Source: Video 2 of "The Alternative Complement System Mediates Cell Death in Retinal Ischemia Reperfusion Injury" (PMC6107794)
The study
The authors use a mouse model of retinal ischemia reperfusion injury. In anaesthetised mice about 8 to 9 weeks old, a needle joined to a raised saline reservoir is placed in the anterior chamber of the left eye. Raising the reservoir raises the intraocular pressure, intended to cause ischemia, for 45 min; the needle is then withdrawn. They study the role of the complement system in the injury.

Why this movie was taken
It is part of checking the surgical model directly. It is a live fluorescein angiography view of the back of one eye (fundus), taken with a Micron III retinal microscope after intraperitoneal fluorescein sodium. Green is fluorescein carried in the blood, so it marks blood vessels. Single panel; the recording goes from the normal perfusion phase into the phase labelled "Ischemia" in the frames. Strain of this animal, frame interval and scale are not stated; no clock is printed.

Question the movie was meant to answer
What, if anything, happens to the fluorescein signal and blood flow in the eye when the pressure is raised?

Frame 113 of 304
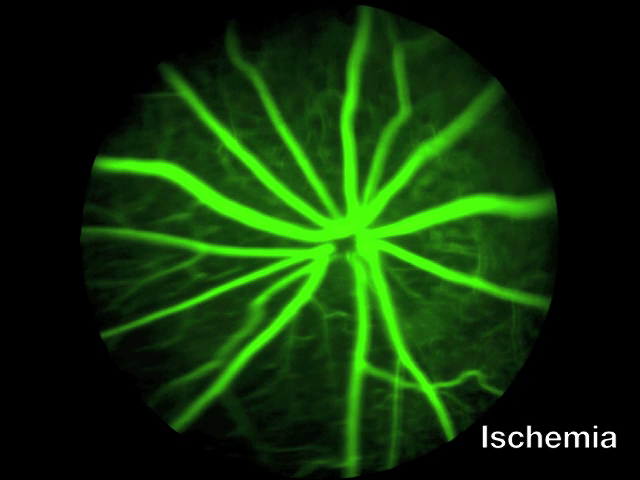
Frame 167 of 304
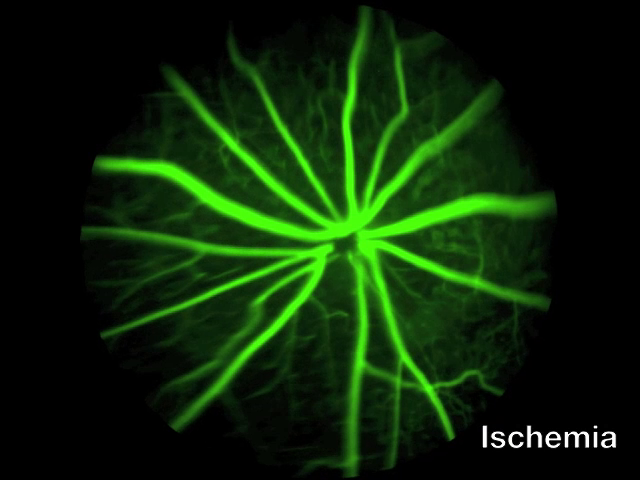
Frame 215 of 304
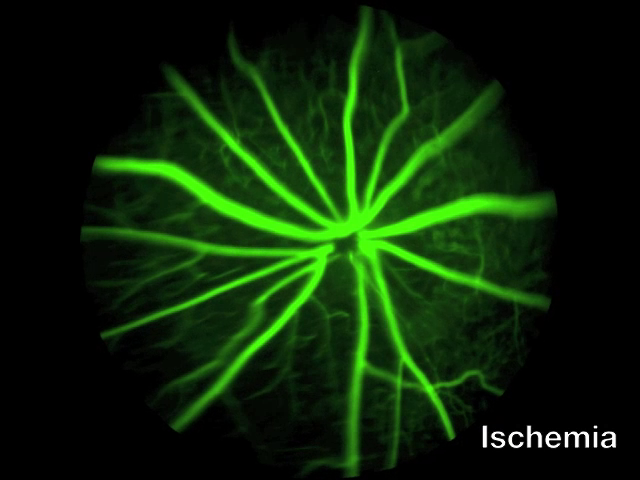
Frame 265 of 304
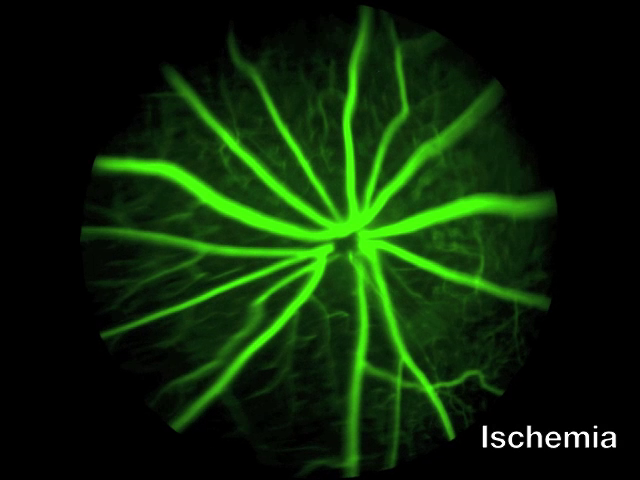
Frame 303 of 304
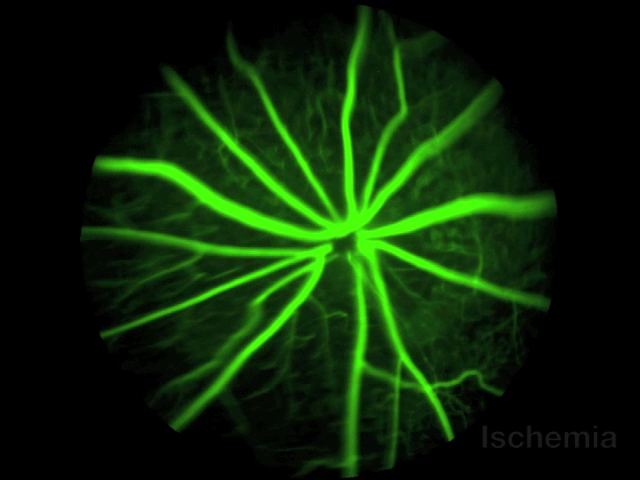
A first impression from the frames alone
Retinal capillaries keep their dye and their paths throughout the recorded ischemia phase. Frames: the same fine loops and brush-like branches can still be traced at sharp moments after the fade, through to the last frames. Knowledge: emptied or collapsed capillaries would lose their dye, whereas stalled capillaries behind a tight blood–retina barrier could keep it. Inference: the bed is not emptied within this recording. Either some inflow persists or blood is trapped. Filling therefore cannot serve as a measure of flow, and trapped blood would be an interesting ischemic state in its own right.

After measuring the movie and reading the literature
Pressure-starved retinal capillaries dim but stay visible
When the pressure in one mouse eye was raised, the fine retinal vessels lost about half of their dye signal but nearly all stayed visible; whether blood still crept through them is not settled.

No test in these files measures flow during ischemia, so the cause of what follows is inferred.

What is seen is firm for one eye. Raising the pressure does not erase the fine retinal vessels: 109 of 110 measured segments stay visible in the last 40 frames of Video 2, and 106 of 110 in the ischemic part of Video 4, the same vessel pattern; shifted controls pass in about a quarter. The fine pattern correlates at 0.95-0.97 with the pattern before the fade. The refuting result, many disappearing segments, was sought and not found. Segments were chosen among vessels visible beforehand, so the faintest are not represented.

'Keep their dye' is too strong. Capillary signal above its flanks falls by about half, and the background falls more, so capillaries look crisper on a darker bed. The paper's 'lack of choroidal filling' could explain that darkening. From frame 165 the signal does not decline; slopes are slightly positive.

Video 2 cannot say whether blood moves: all blood carries dye, and pulsation could not be separated from a recurrent defocus blip. Video 4 helps. Before release, field contrast is flat (0.15±0.37 per 100 frames), though the above-disc region drifts up (1.07±0.59); after release it rises at about 20. Brightness reaches 6 of 6 sampled arteries at frames 121-135, capillaries at 195-203, and 3 of 5 veins at 185-215; one vein rises early, at 153, and one is saturated. An artery-first front after release favours little or no inflow before it. Against this, two of five veins were already bright during ischemia, and re-widening of lumens could add to the later brightening. I put little-or-no inflow at about 60% late in ischemia and 50% in Video 2.

The caution that filling is not flow stands as established angiographic logic; these movies do not prove stasis. The source's Figure 1B already shows the dim, still-filled bed without capillary comment in the passages read. In a thrombotic mouse model, microvascular fluorescence fell to 35%, not zero. Motion-based OCTA lost retinal perfusion at 105 mmHg in rats, which is compatible with filled but stalled vessels.

A plasma-filled, red-cell-poor lumen remains a lead from one artery judged by eye, and the colour profiles did not support it consistently. Overall: a real observation, a per-segment count added to known behaviour, from one eye.

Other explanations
1. Persistent slow inflow, with dimming due to narrowed lumens carrying ordinary dyed blood (about 40% in Video 2, 30% in Video 4). For: the paper says 'remarkable slowing of blood flow'; apparent trunk widths fall (saturation-biased); rat flux falls progressively at 65-95 mmHg and stops only at 105; two bright veins. If dye concentration is equal inside and outside, flat contrast does not exclude flow. Against: an artery-first bright front enters only after release.
2. Global dimming, gain or vignetting explains the fade (about 15% as the main cause). Against: vessels dim unequally, veins at 204° and 333° staying at 255 while others fall to 92-120, and background falls more than capillaries. Exposure is unknown.
3. Wall or perivascular staining rather than luminal dye (about 10%). For: an artery looks white in colour while one in the matching position fluoresces. Against: the lines brighten in place on reperfusion.
4. Fixed pattern or compression residue (under 3%). Against: shifted controls fail.
These overlap and do not sum to one.

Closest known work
Nearest: PMC6701129 (opened), mouse central retinal artery occlusion; angiographic intensity of microvascular areas fell from 115 to 40 (35%) in ischemia, so signal was reduced but not zero. Same: size of the drop (our background 36-44%). Differs: thrombotic, dextran dye, area averages.
PMC5562765 (opened): rat, cannulated eye; OCTA retinal perfusion absent at 105 mmHg. OCTA reads motion, so filled but stalled vessels would vanish.
PMC5839563 (opened): rat, up to 70 mmHg; capillary perfusion falls.
PMC8058045 (opened): pig, up to 105 mmHg; major lumens start to collapse at 45.
PMC7536233 (opened): macaque, 98 mmHg; minimal capillary flow signal.
PMC4539158 could not be opened.
Left as new: only the per-segment count of dye-visible capillaries (109/110 and 106/110) in a pressure-ischemia angiogram of one eye; not found in the passages read.

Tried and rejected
Pulsation spectra for flow versus stasis: dominated by the blip rhythm near 0.16 cycles per distinct frame, undecided. Large-vessel retention and width: limited by saturation. A dip in veins as old blood is pushed out: not found (minimum/base about 1.0). Colour-ratio profiles: noisy and inconsistent. Mesh pattern correlation in Video 4 falls to 0.61-0.67 at frames 130-180, during early reperfusion; the printed label may contribute, untested. Time in seconds: no clock, not claimed.

